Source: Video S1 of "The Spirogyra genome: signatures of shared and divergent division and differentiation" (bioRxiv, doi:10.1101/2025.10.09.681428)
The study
The authors sequence the genome of Spirogyra pratensis (strain MZCH 10213), a filamentous green alga with ribbon-like spiral chloroplasts, measure gene expression through its life cycle and under different light and temperature, and examine its cell and chloroplast division.

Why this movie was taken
It is part of the basic description of the living alga; the acknowledgements describe the time-lapse work as covering cell division and spore formation. Cells grew on WHM medium with 0.75% agar and were filmed by transmitted light on an inverted microscope at 200x or 400x, one image per minute. No stain, fluorescent marker or mutant is mentioned; the colours are natural, with green from chloroplasts. Scale bar 50 µm in the first and last frames. The view and label positions differ between these frames, so the file probably joins separate sequences. The printed clock reads 00:02 in the first frame and 10:21 in the last, probably hours:minutes; it may restart between sequences. The file has no descriptive caption.

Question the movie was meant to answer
How do the cells, their walls and their green contents change over time during division and sexual reproduction?

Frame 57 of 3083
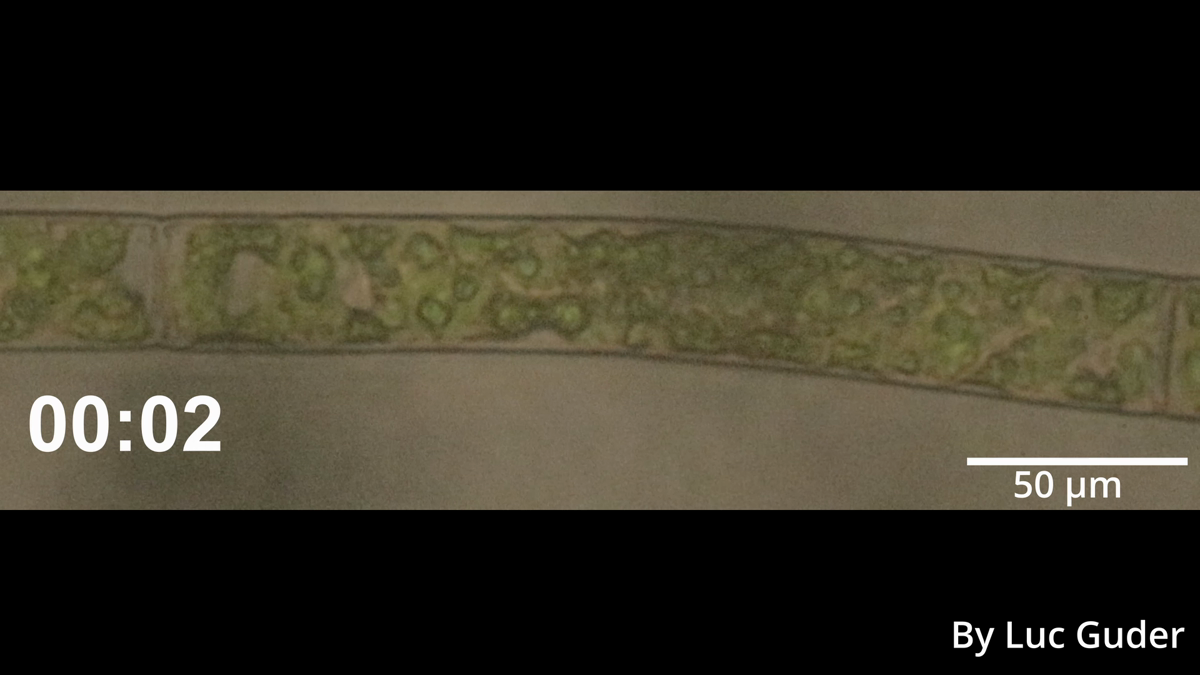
The filament is a single row of Spirogyra cells joined end to end, each a walled cylinder under turgor. The central cell runs between two complete cross walls and is roughly 230 µm long by 30 µm wide. Ribbon chloroplasts normally coil through the thin cytoplasm just inside the wall, around a large vacuole, while cytoplasmic strands hold the nucleus near the cell's middle. Here the chloroplast is so crowded that its turns are hard to follow. The ringed round bodies along it are pyrenoids, where Rubisco concentrates carbon fixation, and the dark rims are probably their starch sheaths. Clear gaps near the left cross wall are probably vacuole.

In other Spirogyra work, a dividing cell builds its new cross wall by a furrow growing inward from the side wall, finished by a phragmoplast at the centre. The furrow must also cut the chloroplast ribbons. The movie can test how wall and plastid division are coordinated, and later perhaps how cells rearrange during sexual reproduction.

For now the cell is intact and vegetative, with no septum between its ends and no conjugation tube. Its length and the denser, darker mid-cell zone, possibly where the nucleus and cytoplasm gather, suggest it may be approaching division, but one frame cannot show this.

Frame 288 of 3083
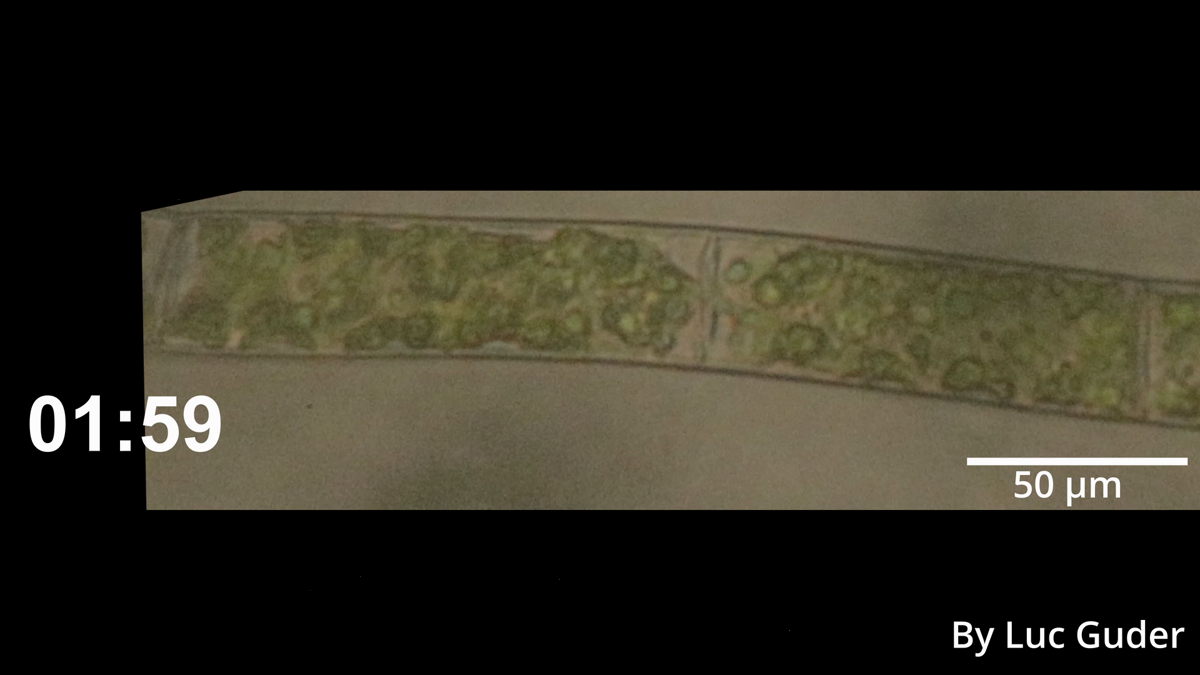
The cell has divided across its dense middle, which supports the earlier guess that it was preparing for this. By 00:41 the crowded chloroplast has thinned there, leaving a clear gap against one side wall, and by about 00:47-00:53 short stubs of new wall stand at both sides of the cell. They lengthen inward, cover much of the width by 01:05, and form a nearly continuous line by 01:17. This fits a septum growing in from the side wall, as in other Spirogyra, and takes roughly half an hour. It separates daughters of about 120 and 100 µm.

Plastid parting and wall growth therefore overlap. Green strands still bridge the centre while the stubs advance, and pale remnants reach the new wall until about 01:25, so the ribbons may be both drawn aside and cut. The centre is the last part of the septum to appear and is still faintest at 01:59, so complete closure is uncertain. Mitosis and any phragmoplast are not resolved.

After about 01:20 chloroplast lobes and pyrenoids move back toward the new wall, especially in the shorter daughter. In the longer daughter, green material also fills the former vacuolar gap by the old cross wall. The ribbons are probably re-spreading in each daughter, though a focus shift could contribute.

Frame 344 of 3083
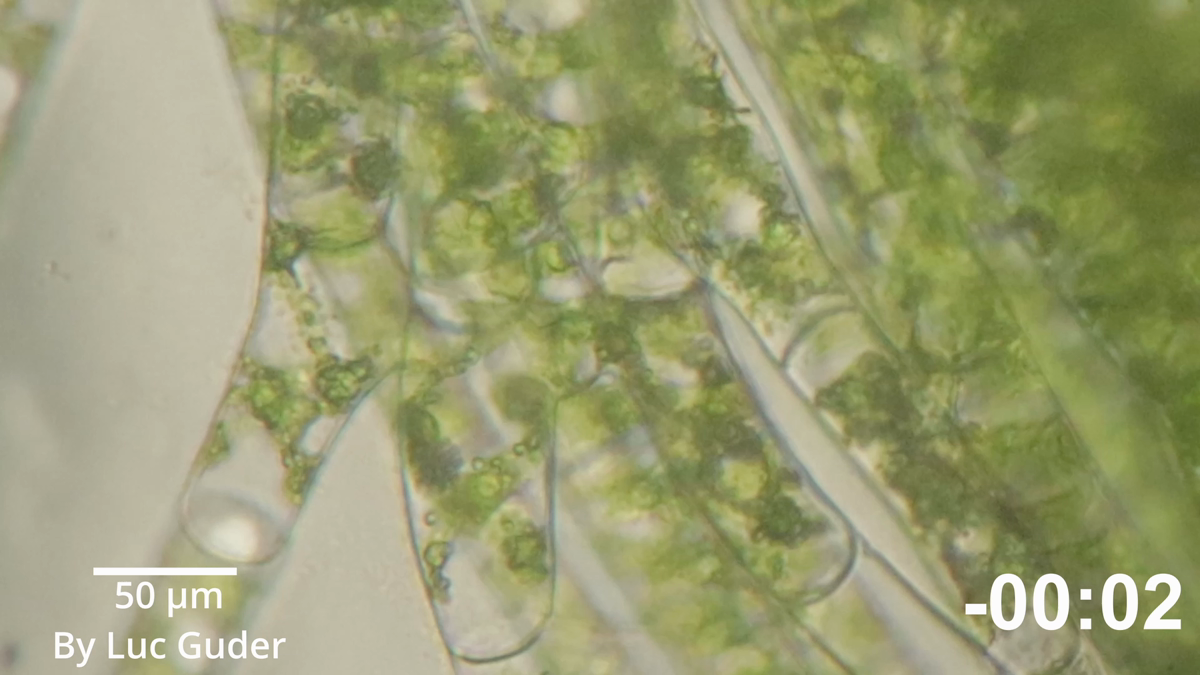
The movie now turns to different cells, in a sequence titled spore formation, so nothing here follows from the division, and whether that septum closed at its centre stays unknown. The clock reads -00:02, so zero probably marks an event chosen by the authors.

These cells are not yet spores: their contents still reach the side walls, and no rounded, thick-walled body is visible. Several have domed end walls and measure roughly 40-50 µm across, against about 30 µm in the dividing filament. At least two domes lie inside side walls that continue past them, so these are probably cross walls bulging toward a neighbour with lower turgor, or one that has died or separated, rather than free tips. The extra width may be the swelling known in fertile Spirogyra cells.

Their chloroplasts form dark clumps joined by beaded strands, probably thinned ribbons with pyrenoids or starch grains, leaving large clear vacuolar spaces near the domed ends. This could be early reorganisation for sporulation, or stress or ageing. No conjugation tube can be identified among the overlapping filaments, so the spores could come from mating or from single cells.

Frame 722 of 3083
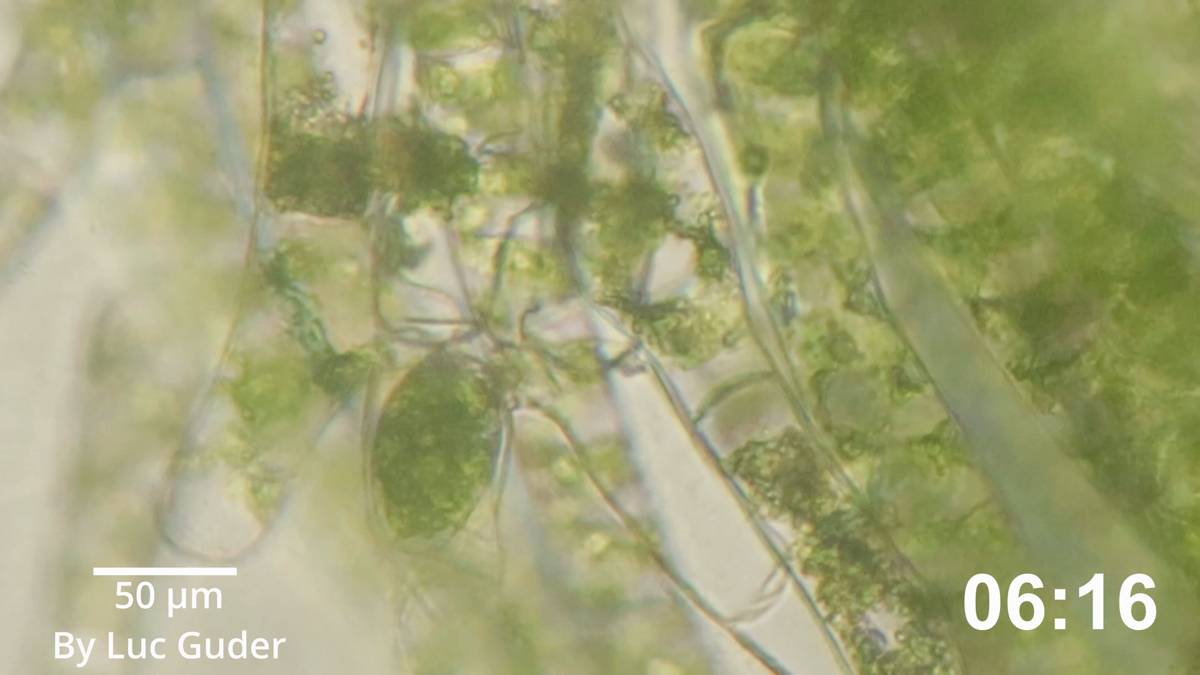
Two neighbouring cells have mated. They are already joined by a short, wide passage, crossed from at least 00:22 by a thin curved partition; I last trace it at 02:04 and cannot find it by 02:16. The donor's chloroplast enters the passage by 02:46, stretches through it as a continuous strand at 02:58, and has almost all crossed by 03:16. The transfer thus takes about 30 minutes, after more than two hours of waiting. By 03:34 the combined contents are a smooth, nearly round body of about 46 by 54 µm, drawn away from the recipient's wall, with a few granules left at the passage. It is very probably a young zygote, compacted by expelling vacuolar water; contractile vacuoles have been described for this in other Spirogyra. By 06:16 it looks longer, about 42 by 65 µm. Nuclear fusion and a thick wall are not visible.

The recipient's cross wall may act as a pressure gauge. It flips to bulge out of the recipient at 00:46-00:52, as the cell beyond begins to condense, then flips back at 02:16-02:22, so the recipient probably loses turgor before the donor arrives. After about 05:04 this wall and a nearby one fold.

Further up, another cell collapses between 01:10 and 01:58 into a granular plug with pale vesicles, which fits degeneration.

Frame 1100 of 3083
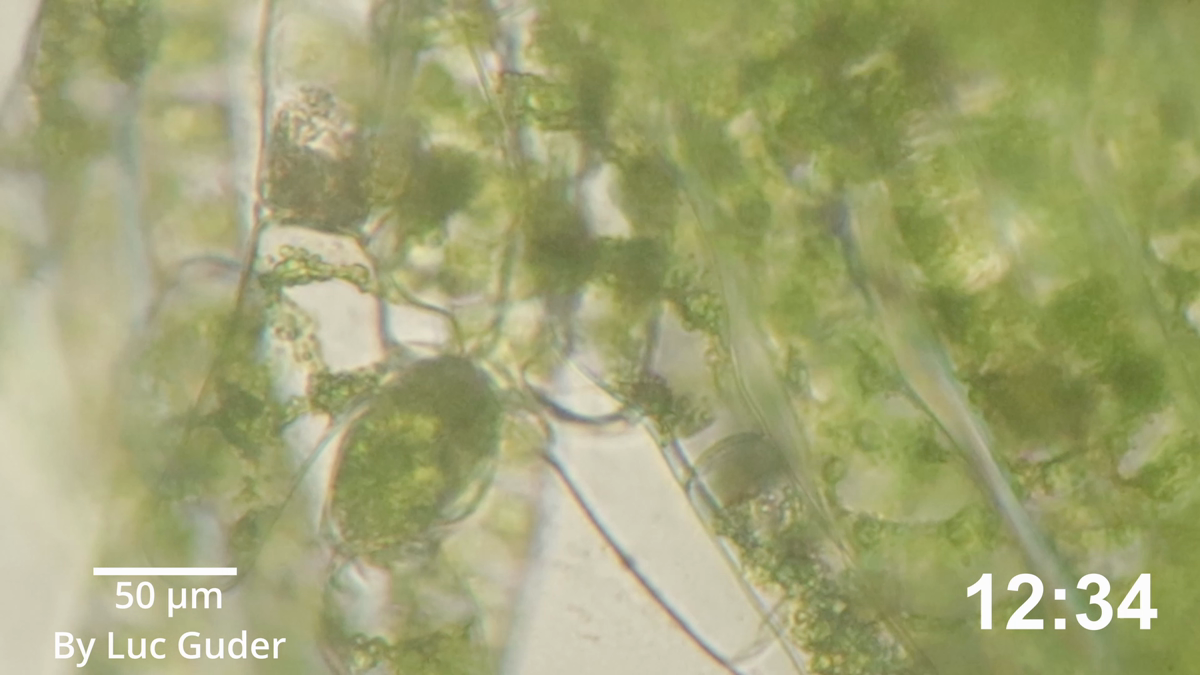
The young zygote has finished its fast compaction and stays one closed, smooth oval for six hours. Its outline lengthens from about 65 to 75-80 µm and widens to about 50 µm, which could be slight re-expansion or an elongated body rolling into view: from about 09:28 it also tilts while nearby filaments shift, suggesting it is carried or pushed by its surroundings. Its evenly dense contents become patchy, with brighter chloroplast regions inside, and a thin pale margin is clearer on one side by 12:34. This may be early spore-wall deposition, but a gap beneath the old wall or a focus change could look the same. In other Spirogyra, young zygotes have only thin outer and inner wall layers, and the dense middle layer is added later (PMC10978657).

The two condensed cells further up do not fuse. The collapsed one turns browner and more granular, with its pale, vesicle-like bodies standing out, which still fits degeneration. Of the two folded end walls near the zygote, one returns to a smooth arc by about 08:16, so permanent turgor loss there is doubtful, while the other, next to the recipient, stays wavy.

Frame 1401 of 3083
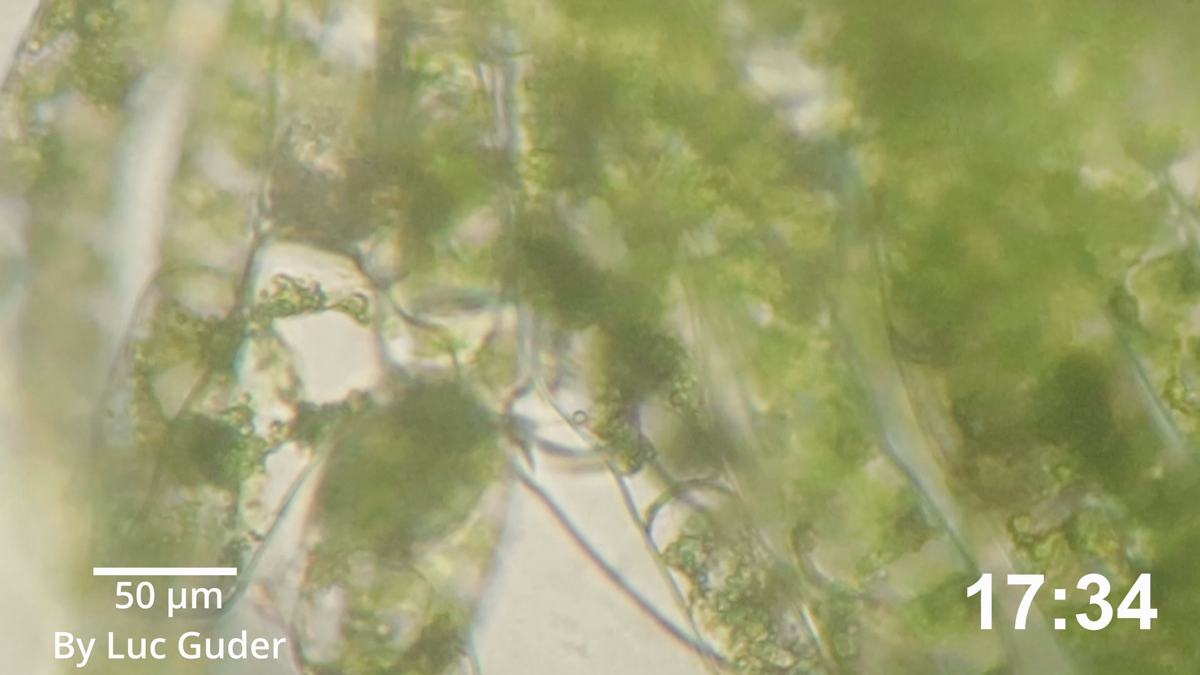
The zygote appears to be in a quiet phase: over five hours it stays one closed, dense oval with no clear further shrinkage, division or emptying. Its filling and compaction took under an hour, so what follows is probably slow internal work, such as chloroplast reorganisation, reserve storage and wall deposition, none of which is resolved here. Its bright chloroplast patches and pale margin fade as it leaves focus, so the margin I suggested might be early spore wall remains unconfirmed.

Not every cell is following this path. The neighbour above the zygote keeps its beaded chloroplast strands stretched across a clear vacuolar space, with no compaction into a spore. The brownish, granular cell further up neither recovers nor forms a smooth oval, which still fits degeneration. On the zygote's other side, chloroplast gathers into dark, compact clumps from about 15:00, which may be early condensation, although drift and focus also change. Domed end walls come into view beside the zygote and at the group's edge, but filament drift and focus changes explain these as well as swelling does. No second mating can be identified.

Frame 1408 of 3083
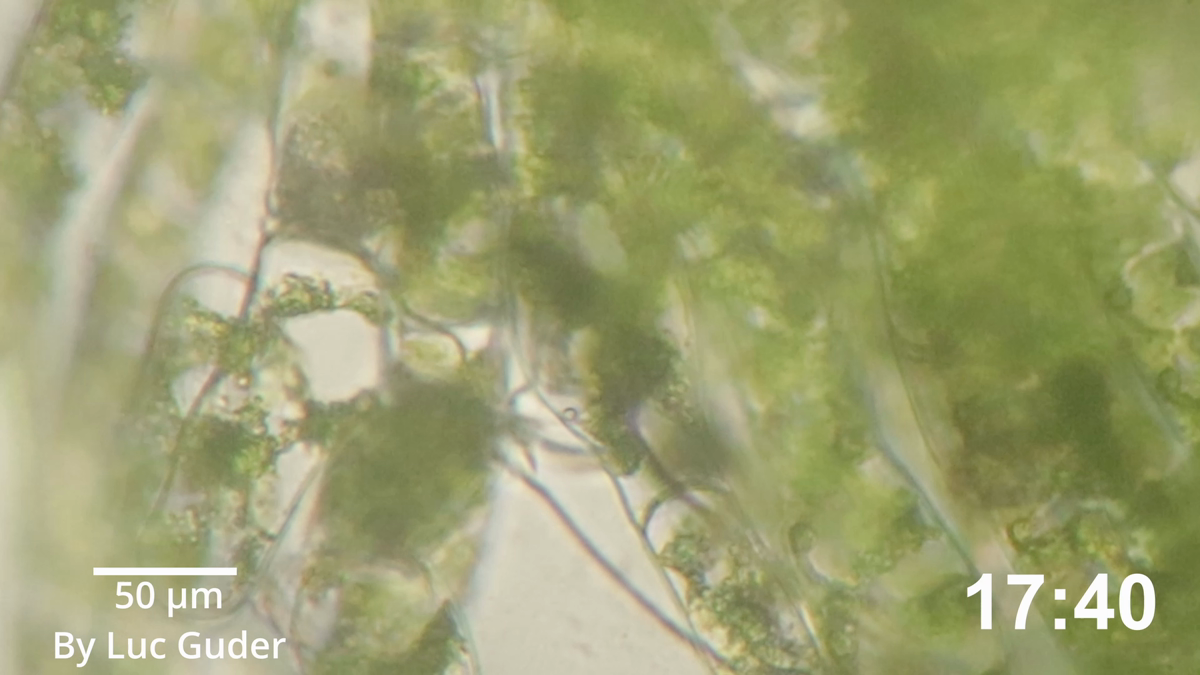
The cells did not visibly advance in these six minutes. The apparent change comes within about one minute and affects neighbouring filaments together, which fits a refocus or small shift of the group rather than growth or contraction.

The sharper view does clarify the cell beside the zygote's beaded neighbour. Its domed free end was already faintly present and is now a smooth, continuous arc over a clear, probably vacuolar space, with chloroplast clumps below. That shape suggests the cell still holds turgor and that its end wall bulged after an adjoining cell separated or lost pressure, as I proposed for other domed ends. Its contents have not rounded up, so it shows no sign of becoming a spore.

The beaded neighbour keeps its chloroplast strands, and the brownish cell stays granular. The zygote remains a dense mass, but its blurred outline says nothing new about its wall.

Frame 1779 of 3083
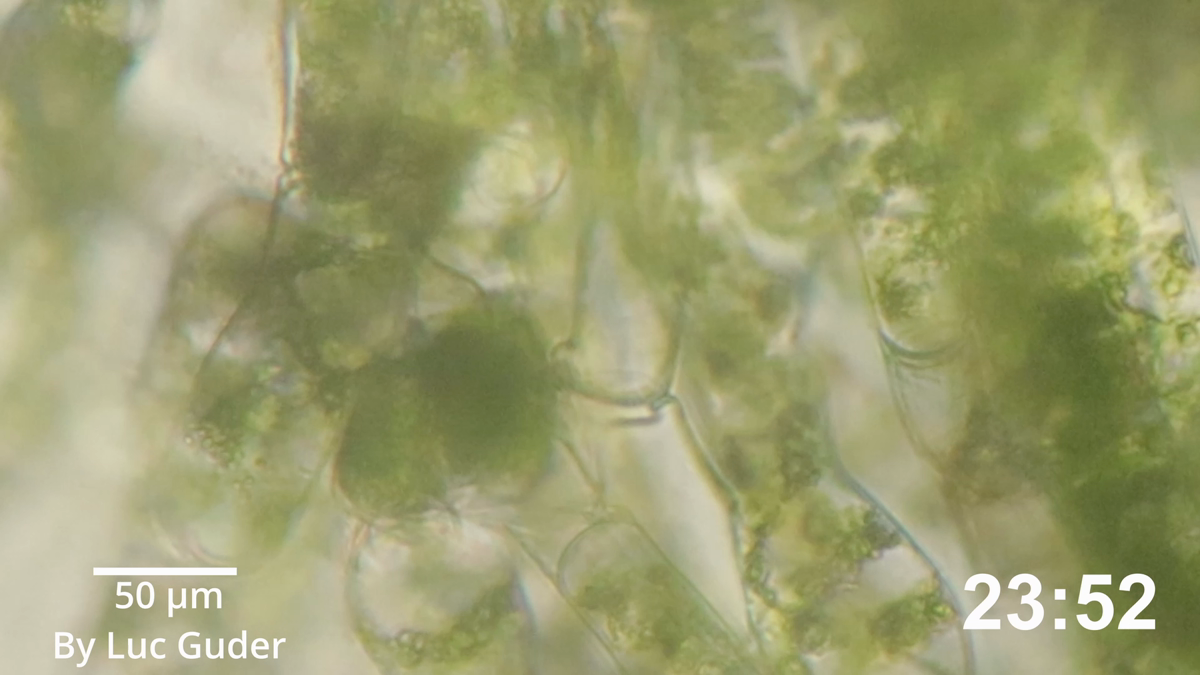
A second protoplast compacts into a spore-like body beside the first zygote. Its chloroplast is still loose granular clumps at 18:46. From 18:52 one mass gathers against a domed end wall, moves away from it, and by 19:04-19:10 joins a second dark mass farther along. By 19:22 they form a single smooth, rounded body about 50 µm across, with clear space between it and the domed wall. That half hour matches the first zygote's filling and contraction, so water loss is again likely. The two masses could be chloroplast from opposite ends of one cell, giving a single-cell spore, or two mating protoplasts. No donor wall or connecting tube can be traced here, so a second mating is plausible but unproven.

From 20:46 the two bodies come to overlap as surrounding walls shift too. Their shared zone is darker and each keeps its own outline, which fits one lying over the other rather than fusing. The first zygote regains sharp, granular chloroplast texture but shows no clear thick wall.

The beaded neighbour's strand breaks into scattered granules by 20:46 and its clear space then becomes murky, through either collapsing strands or overlying cells. The brownish cell shows no recovery.

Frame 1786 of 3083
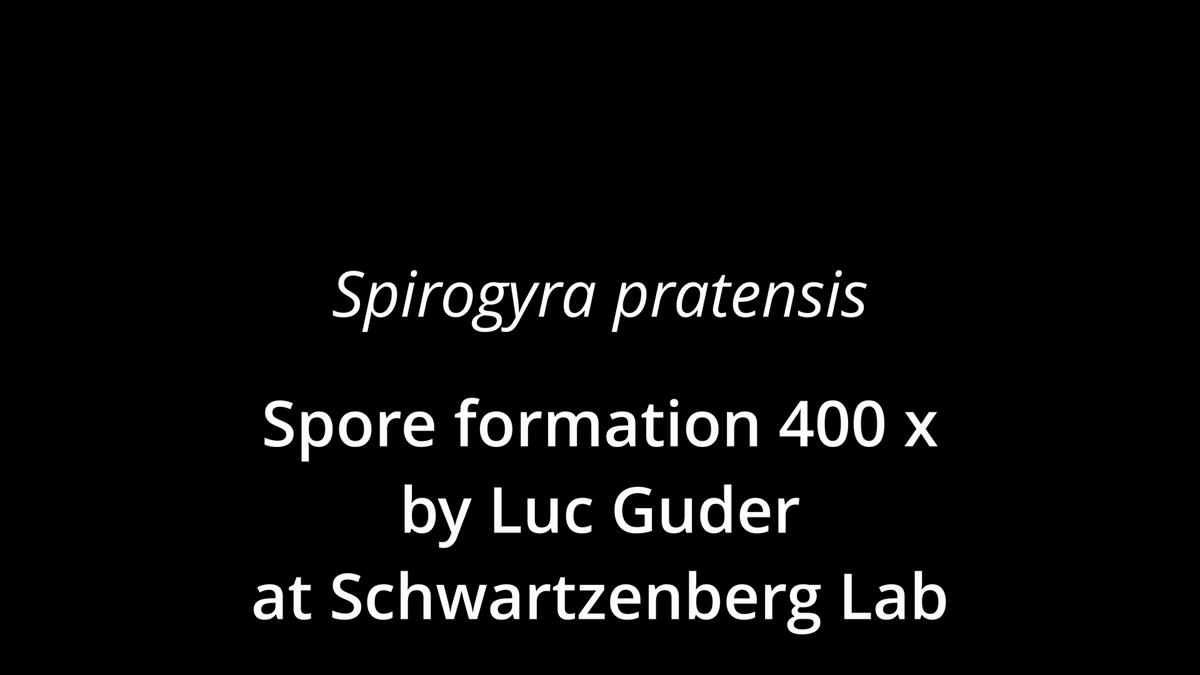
No cells are visible now. The first spore-formation sequence ends around 23:52, and a title card announces another at 400x, so the fate of these cells cannot be followed further. At their last view, the zygote and the second compacted body still overlap as two dense masses, with no resolved thick wall on either. Transfer and contraction of protoplasts, each completed in well under an hour, are therefore what this sequence records best, while spore maturation, which takes much longer in other Spirogyra, remains unseen.

The title says "spore formation" without naming conjugation, so it does not settle whether the second body came from mating or from a single cell. If the next sequence shows new cells, a donor emptying through a visible connection as its partner fills would show whether the first pair's behaviour is repeated. A protoplast rounding up alone, with no neighbour emptying, would show that single-cell spores also form here.

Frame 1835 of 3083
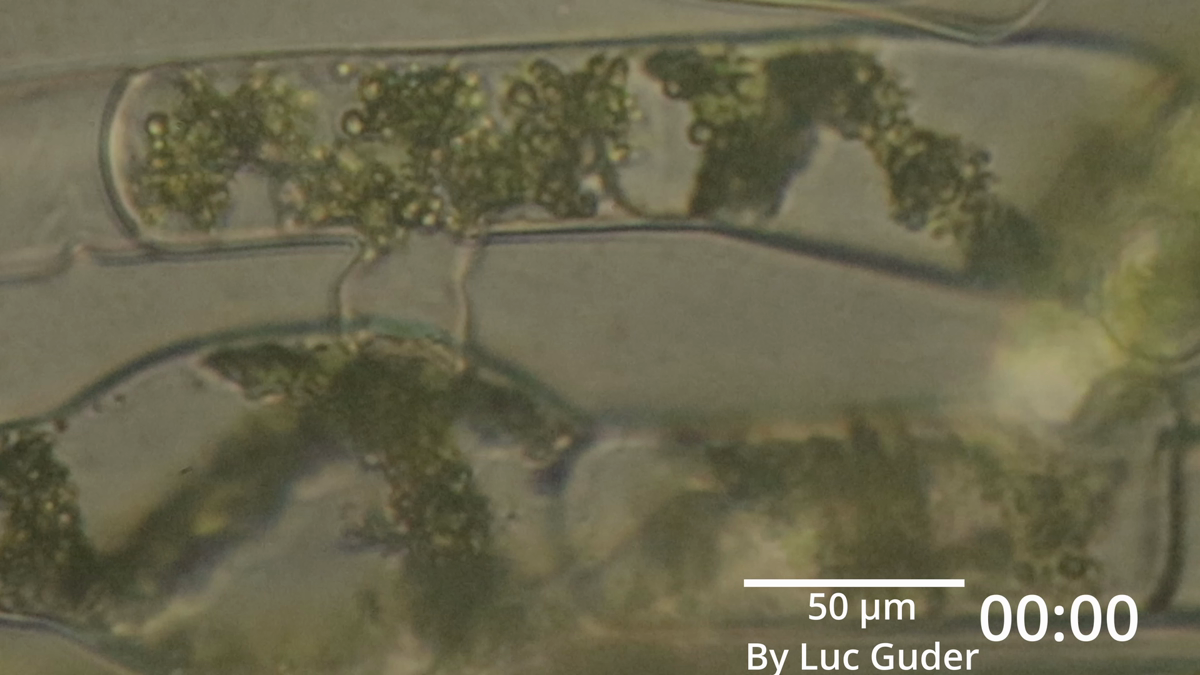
Two different cells are now joined by a conjugation tube, so this sequence begins with mating already under way. Their filaments lie side by side, and paired walls about 25 µm apart bridge the roughly 20 µm gap between them. In other Spirogyra, such tubes grow from paired outgrowths whose contact wall dissolves to let one protoplast through. Here an arc of wall still seems to cross the tube's base at the lower cell, so the passage may be closed, although overlap could produce that line.

Neither protoplast has contracted fully or crossed. The upper cell keeps granular chloroplast masses, with ringed bodies that are probably pyrenoids or starch, and a little green material reaches the tube's mouth. The lower cell bulges toward the tube, with chloroplast gathered beneath it. That swelling suggests a recipient, making the upper cell the likely donor, but only the direction of transfer can confirm this.

The tube shows that mating occurs in this material, without proving how the earlier second body formed.

